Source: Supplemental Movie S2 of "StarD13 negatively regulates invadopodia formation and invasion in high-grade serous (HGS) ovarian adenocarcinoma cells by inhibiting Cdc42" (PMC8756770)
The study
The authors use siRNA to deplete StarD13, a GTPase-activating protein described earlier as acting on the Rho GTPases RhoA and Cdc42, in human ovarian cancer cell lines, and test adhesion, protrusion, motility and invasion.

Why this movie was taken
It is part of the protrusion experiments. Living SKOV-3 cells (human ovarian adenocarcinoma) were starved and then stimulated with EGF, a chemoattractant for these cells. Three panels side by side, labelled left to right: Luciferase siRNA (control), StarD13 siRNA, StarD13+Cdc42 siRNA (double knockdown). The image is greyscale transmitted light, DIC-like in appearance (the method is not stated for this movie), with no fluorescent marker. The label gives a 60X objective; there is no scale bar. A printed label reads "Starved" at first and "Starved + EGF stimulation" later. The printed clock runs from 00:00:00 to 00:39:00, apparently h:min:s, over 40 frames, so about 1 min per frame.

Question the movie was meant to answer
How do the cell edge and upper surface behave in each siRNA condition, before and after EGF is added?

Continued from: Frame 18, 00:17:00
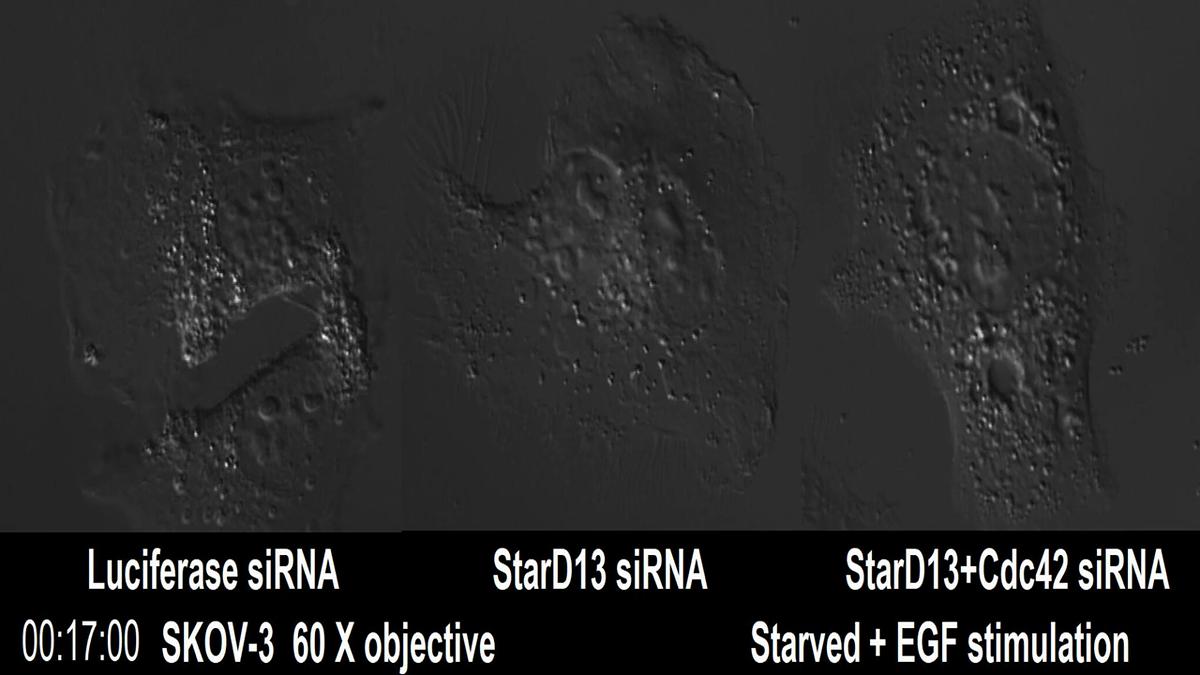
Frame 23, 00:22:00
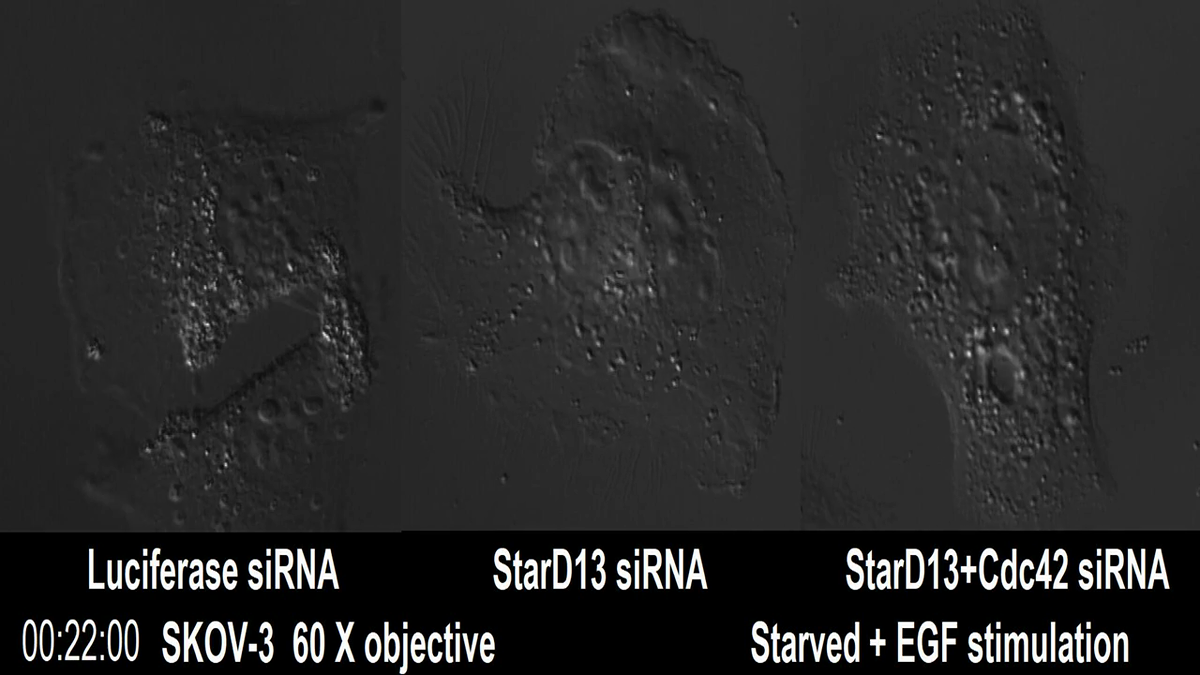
The StarD13-depleted cell is now slowly spreading as well as ruffling at its upper lobe, about thirteen minutes after the EGF label appears. From 00:19:00 the scalloped rim forms a nearly continuous line from the tip down the shoulder. Tip, shoulder and gap-facing flank all lie slightly further out than at 00:17:00, in the same direction on every side of the lobe, which a focus change would not produce. Sustained branched-actin assembly downstream of EGF receptor probably maintains the folds, with newly adhered membrane beginning to hold. A broad fold has separated from the shoulder rim and lies further in, as a ruffle carried rearward on the upper surface would. The nuclei continue to shift toward the lobe, and the rear stays withdrawn behind its retraction fibres, so the cell has a front and a back.

The tip of the lobe was already creeping outward before EGF; the shoulder and flank began only around its arrival.

The control lamella, crisp at 00:19:00, shows no clear advance or folding. The double-knockdown cell keeps its main borders and faint fringe, but its thin side extension has drawn in slightly. Neither matches this ruffling, which fits a Cdc42 requirement, but with so few cells that remains tentative.

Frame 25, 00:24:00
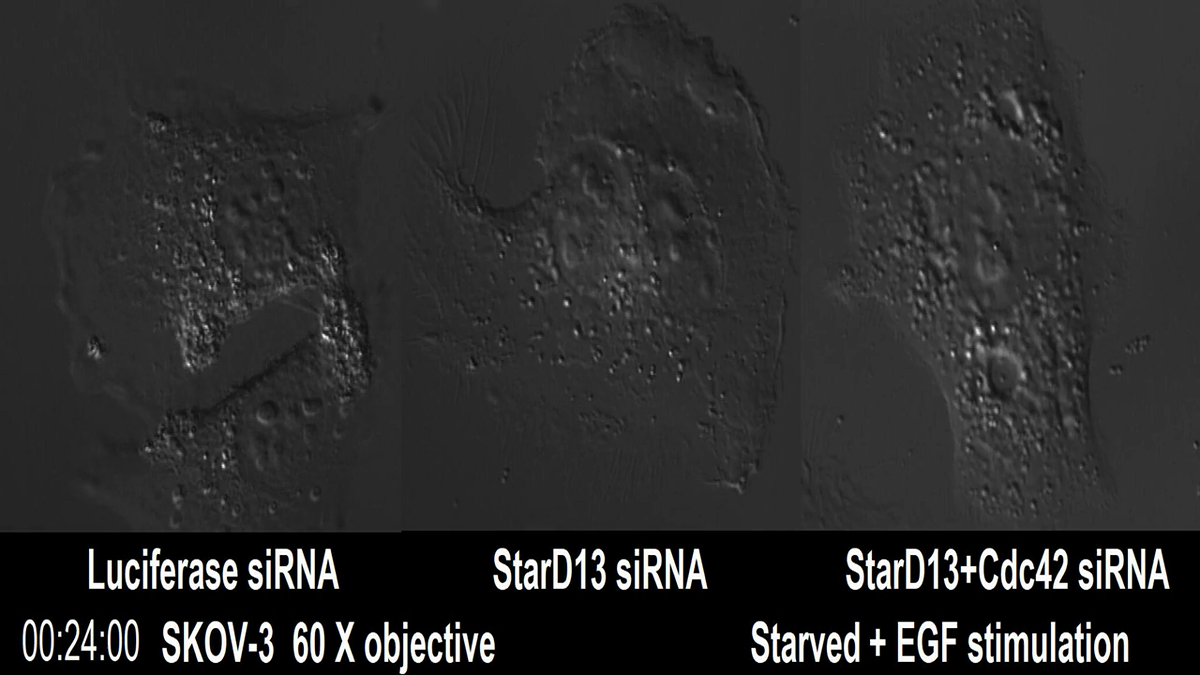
The StarD13-depleted cell maintains its ruffles about fifteen minutes after the EGF label appears, and its lobe holds the ground it has gained. Its upper rim and shoulder stay scalloped, and a short crisp ridge stands on the side edge lower down, so local actin assembly and folding probably continue. The outward creep of the lobe is too slow to resolve well over two minutes, but no part of it has fallen back, which supports real spreading rather than a transient bulge. Retraction fibres at the quiet corner and along the withdrawn lower margin sharpen as focus drops, and both margins nearly hold.

The control's outer lamella now looks wavier and may lie slightly further out than at 00:22:00, relative to the bright body behind it. This could be a modest, delayed EGF response, but focus blurs that edge, so it needs to persist.

The double-knockdown cell shuffles granules between nearly unchanged margins, and its faint fringe beside the nucleus does not grow. Short linear structures appear below the vacuole-like body, perhaps mitochondria or actin bundles revealed by focus. Its edge still shows no comparable ruffling.

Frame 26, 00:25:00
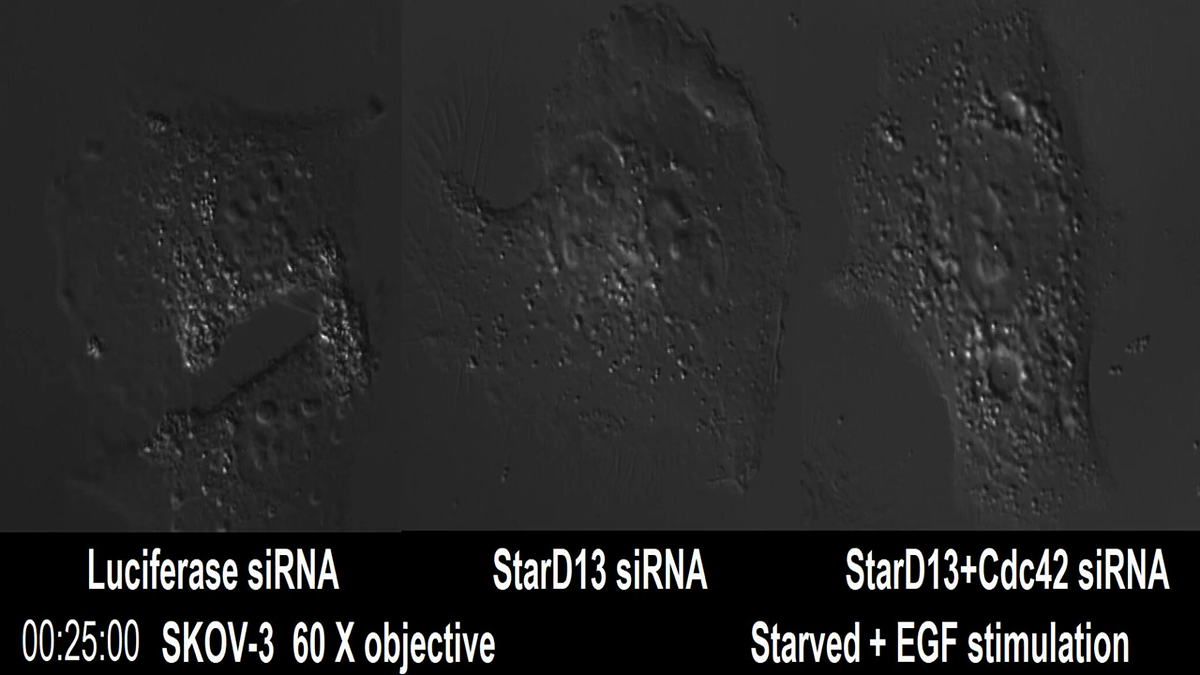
The StarD13-depleted cell keeps its ruffles standing for another minute, about sixteen minutes after the EGF label appears. Its upper rim and shoulder stay scalloped, and an uneven ridge continues down the side edge. The retraction fibres fade as the focal plane rises, yet these folds remain readable, which again suggests they project above the substrate. A curved fold behind the shoulder is also clearer. It has been working inward from the rim since about 00:12:00, and a granule just behind it has shifted the same way, so it is probably an upper-surface ruffle, or the back of a thickened ruffling zone, carried by rearward flow rather than a product of this focal shift. Branched actin is probably still turning over here while the withdrawn corner holds.

The control's possible delayed advance gains no support: where its outer edge can still be followed, it holds position and looks smoother, while the wavy stretch below the bright body is lost to defocus.

In the double-knockdown cell, granules rearrange between steady margins, with no comparable ruffling. Its sharper nuclear outline probably reflects focus.

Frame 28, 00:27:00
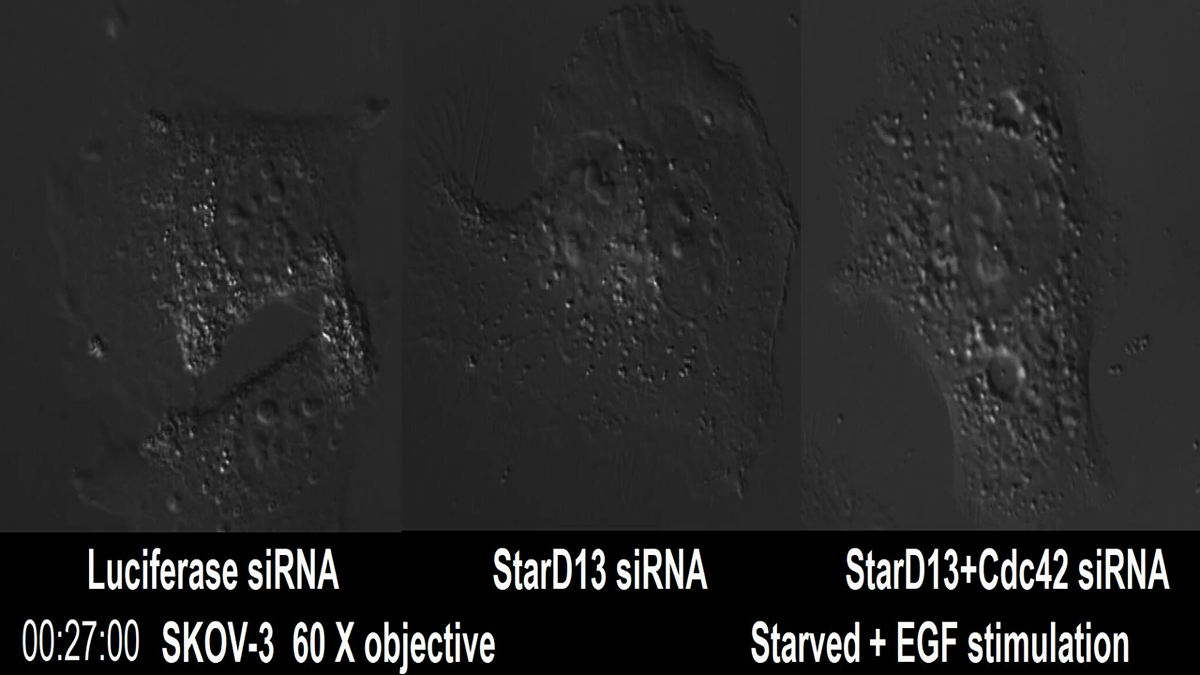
The StarD13-depleted cell is still remodelling its active edge about eighteen minutes after the EGF label appears, but the ridge is changing form rather than advancing. The broken side ridge remains uneven at 00:26:00, then reads as a smoother, longer line at 00:27:00, while the shoulder stays scalloped. Ruffles may be settling or merging there, although a focal shift could contribute. The shoulder bulges close to the panel border, so a small outward move cannot be judged well. Fine streaks now run inward from the upper rim, perhaps actin bundles or radial folds in the thin sheet. Retraction fibres still anchor the quiet corner, and granules below the two nuclei have regrouped, so transport continues.

In the control, a faint rounded margin beside the lower cell becomes easier to see at 00:27:00; it could be a thin protrusion, but needs to persist. The double-knockdown cell holds its concave margin and opposite border while granules rearrange, still without comparable ruffling.

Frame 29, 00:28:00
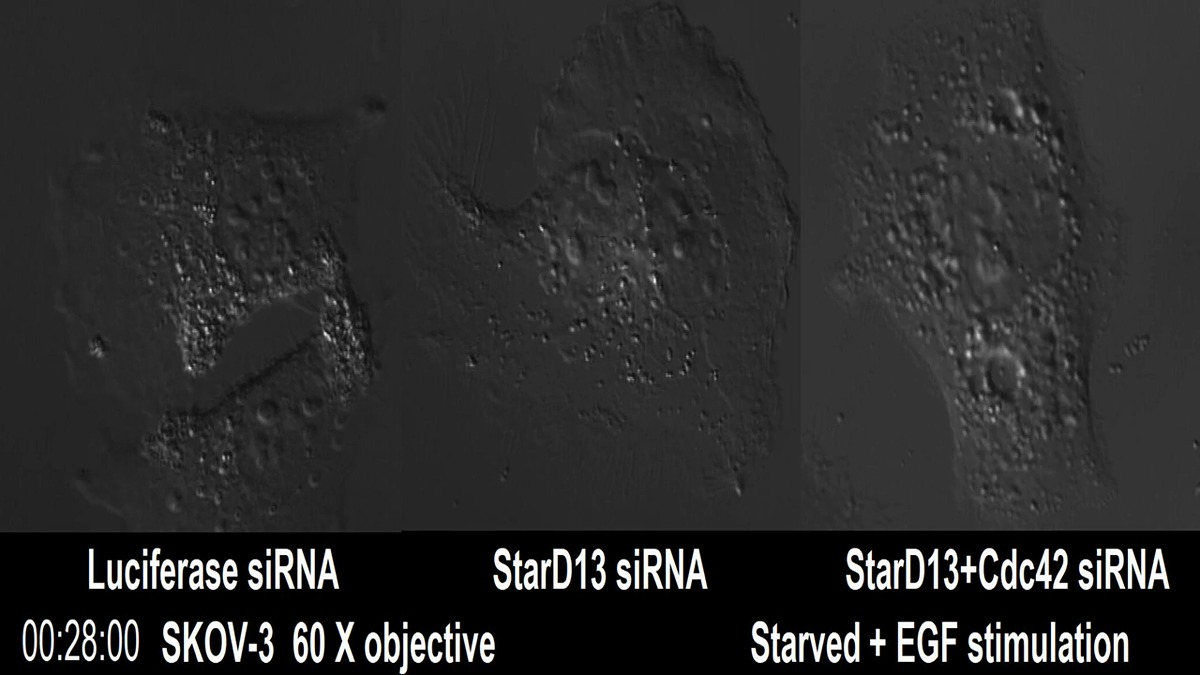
The StarD13-depleted cell keeps folding its active edge about nineteen minutes after the EGF label appears, still without clear net spreading. The long, smooth side ridge of 00:27:00 is uneven and broken again, so the settling or merging I suggested did not last. The tip, shoulder and gap-facing flank remain finely scalloped, as expected if branched actin keeps raising and losing small folds, though a focal shift may sharpen this relief. The quiet corner stays put, with its retraction fibres still fanning outward.

The double-knockdown cell rearranges granules around the nucleus and vacuole-like body, both of which hold position. Its organelle-free band inside the concave margin is easier to see, but the border has not moved, so this is probably focus or granule displacement rather than protrusion. The faint fringe beside the nucleus does not clearly extend.

In the control, the rounded margin beside the lower cell remains only faintly visible and does not grow, leaving a delayed response unconfirmed.

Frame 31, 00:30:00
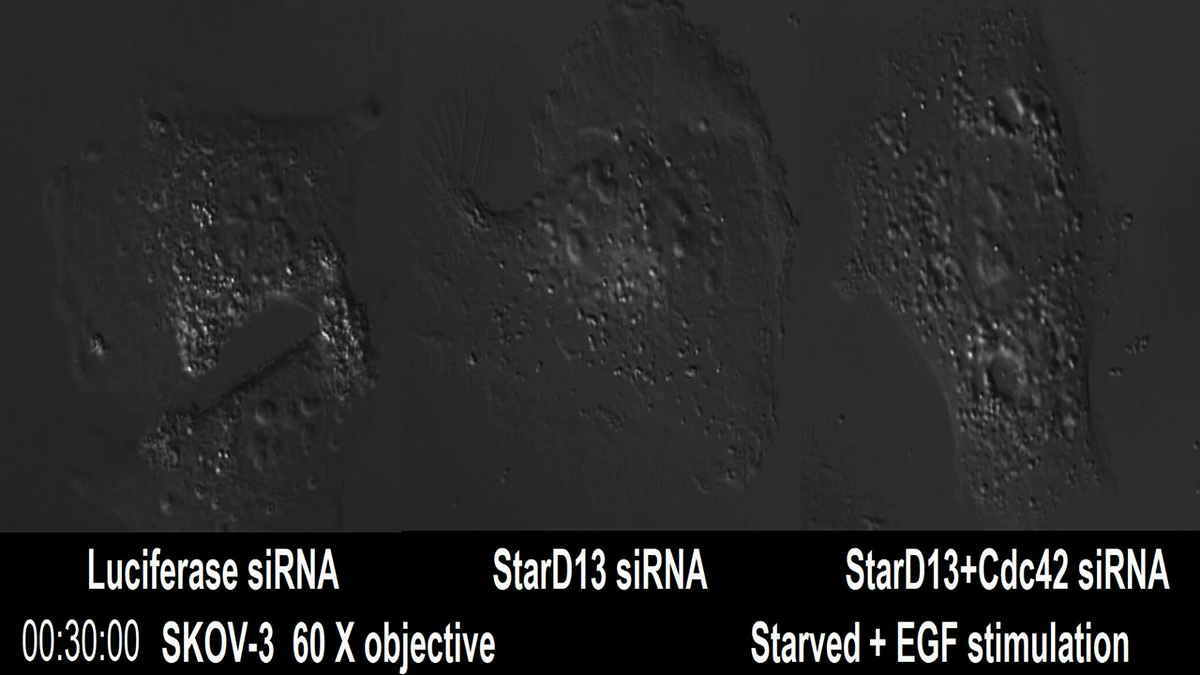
The StarD13-depleted cell renews edge activity at the lower end of its side edge, about twenty-one minutes after the EGF label appears. This end was left behind as a rounded lobe when the rear withdrew and had narrowed to a tip by 00:28:00; it becomes a rounder, folded margin at 00:29:00 and stays so at 00:30:00. A small lamellipodium or ruffle built by branched actin is a plausible cause, although focus changes too. The upper lobe and shoulder remain scalloped, and the tip of the lobe now reaches the edge of the panel, so its further advance cannot be followed. The nuclei have shifted well toward this lobe since EGF arrived, while the quiet corner and lower margin remain on their retraction fibres.

The control's outer lamella is easier to trace at 00:30:00, with a slightly folded rim close to its earlier position. That could be weak ruffling, but not a confirmed advance. The gap between the control cells has narrowed a little since EGF arrived.

In the double-knockdown cell, a granule cluster in the upper cytoplasm changes from a compact group to a line, then a loose loop, so transport continues after Cdc42 depletion. A small round body now sits at the outer edge of the fringe beside the nucleus, probably an attached particle; the margin itself does not clearly extend, and the concave border holds.

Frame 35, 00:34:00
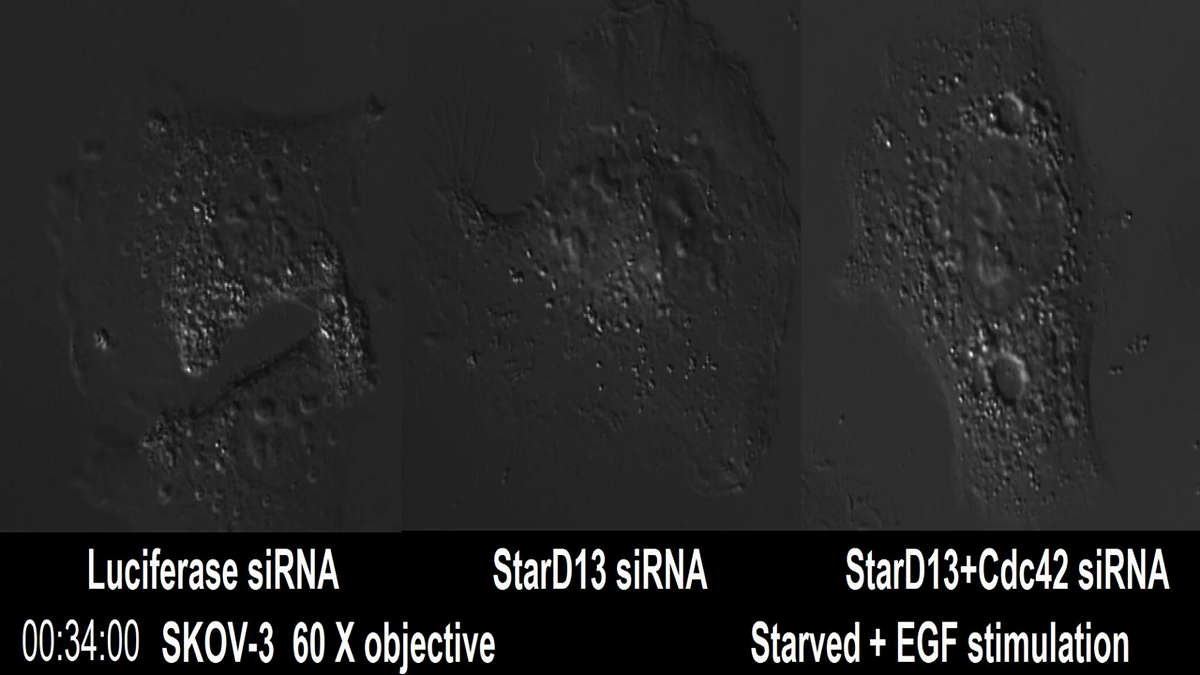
The StarD13-depleted cell keeps its active edge raised about twenty-five minutes after the EGF label appears. The upper rim and shoulder remain irregular; the shoulder has edged slightly outward since 00:30:00, while the tip of the lobe runs off the panel. Fine streaks still run inward from the rim, so they are probably persistent actin bundles or radial folds. The rounded, folded margin at the lower end of the side edge persists to 00:34:00, which supports a real local ruffle. On the gap-facing flank, the scalloped ridge thins to a fainter line and stops advancing; folds may be subsiding there, though focus could soften it too. Granules regroup beneath the nuclei and along the nuclear border while retraction fibres hold the quiet corner. Spreading is now concentrated on one side of the lobe.

The control's outer rim looks broken and lumpy at 00:32:00–00:33:00, then smoother along its lower part, consistent with weak, brief folding at most, but the gap between the control cells continues to narrow as its borders draw together. The double-knockdown cell's sharper nucleus and vacuole-like bodies fit a focus change; granules rearrange while both margins hold, again without comparable ruffling.

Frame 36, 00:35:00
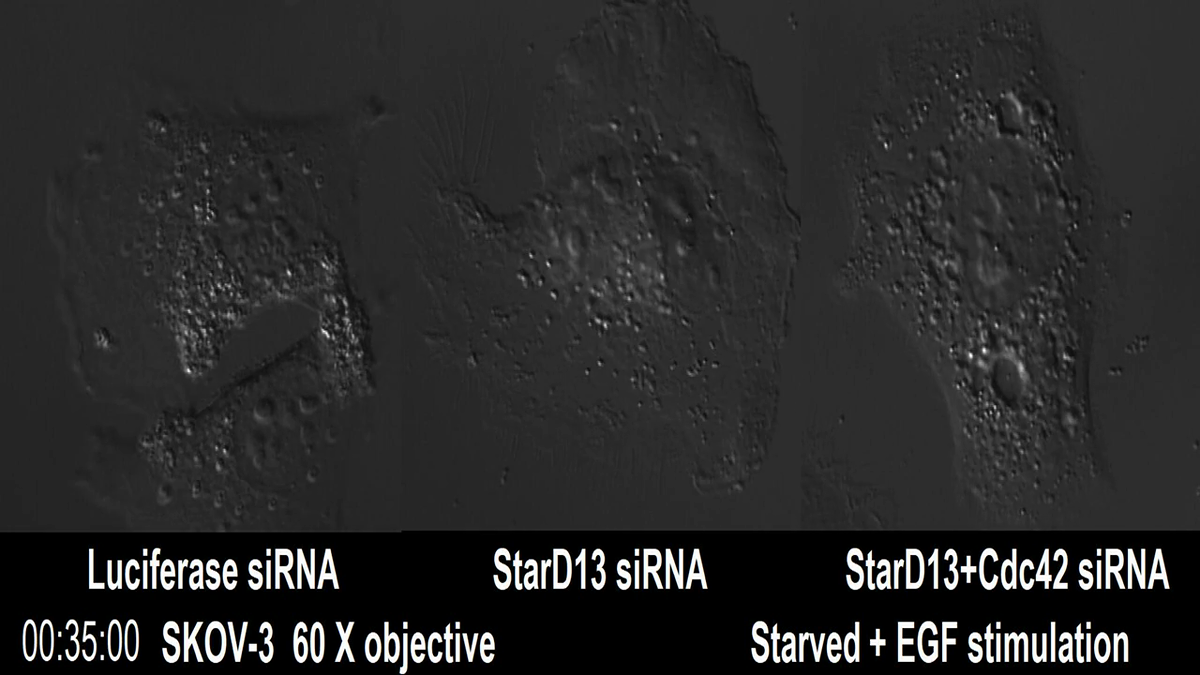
The StarD13-depleted cell still keeps a folded active edge about twenty-six minutes after the EGF label appears, with no clear outward step. Its shoulder now carries a crisper, finely toothed ridge that continues down the side edge in broken segments, with a sharper kink where it bulges. The ridge probably reflects branched actin rebuilding small folds in place, though the nuclei and granules also change in clarity, so focus contributes. The bulge meets the panel border, which hides any small advance there. The rounded fold at the lower end of the side edge and the retraction fibres at the quiet corner both persist. Granules below the nuclei regroup into a short curved cluster, so transport continues.

The control's outer lamella reads more clearly but holds its position. In the double-knockdown cell, granules rearrange and the nuclear outline fades, probably with focus, while the concave margin and the opposite border stay put without comparable ruffling.

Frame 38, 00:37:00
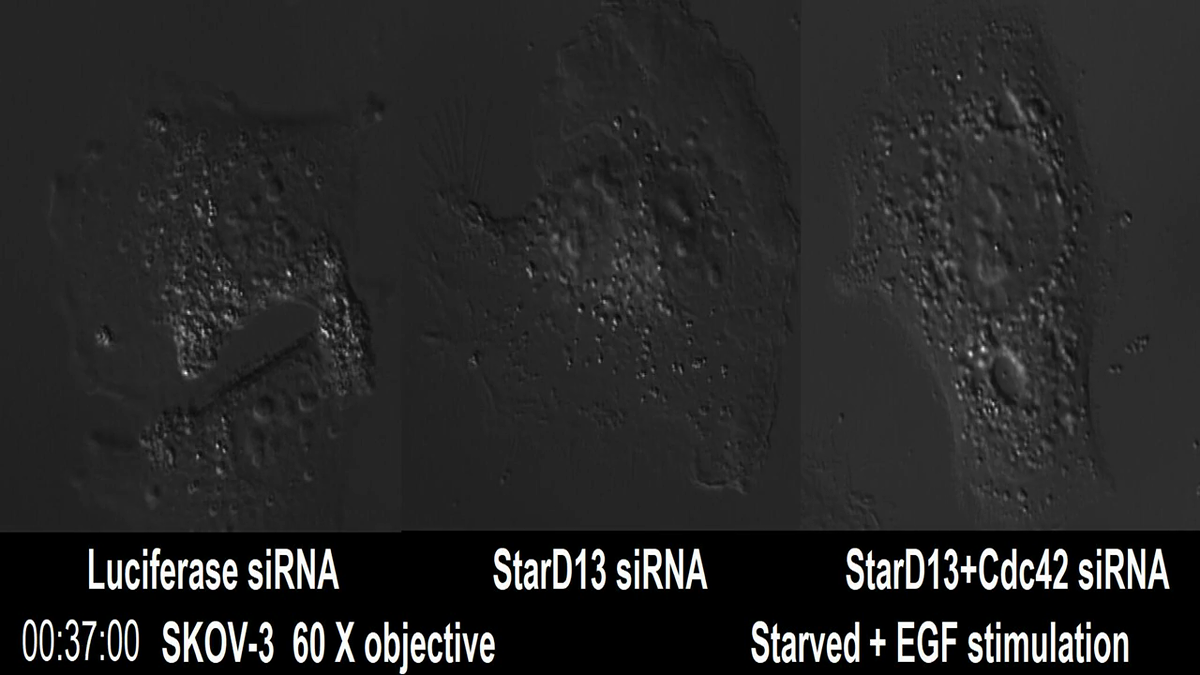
The StarD13-depleted cell keeps its folded edge about twenty-eight minutes after the EGF label appears, but the folds are not building outward clearly. Its shoulder and side ridge, finely toothed at 00:35:00, read softer and less continuous by 00:37:00. Some small ruffles may have subsided, although the retraction fibres sharpen at the same time, so a lower focal plane could blur folds standing above it. The margin at the lower end of the side edge instead shows a more complete, crinkled outline in nearly the same place. Its persistence since 00:29:00 supports a thin, actin-rich sheet or fold there, without clear further advance. Granules below the nuclei regroup while the quiet corner stays anchored.

In the double-knockdown cell, bright granules shift beside the vacuole-like body and others line the lower nuclear border, so transport continues. Both margins hold, without comparable ruffling. In the control, the gap is narrower than when EGF arrived because its two borders are drawing together, so these cells still remodel slowly; their outer lamella is folded at its upper end but shows no confirmed advance.

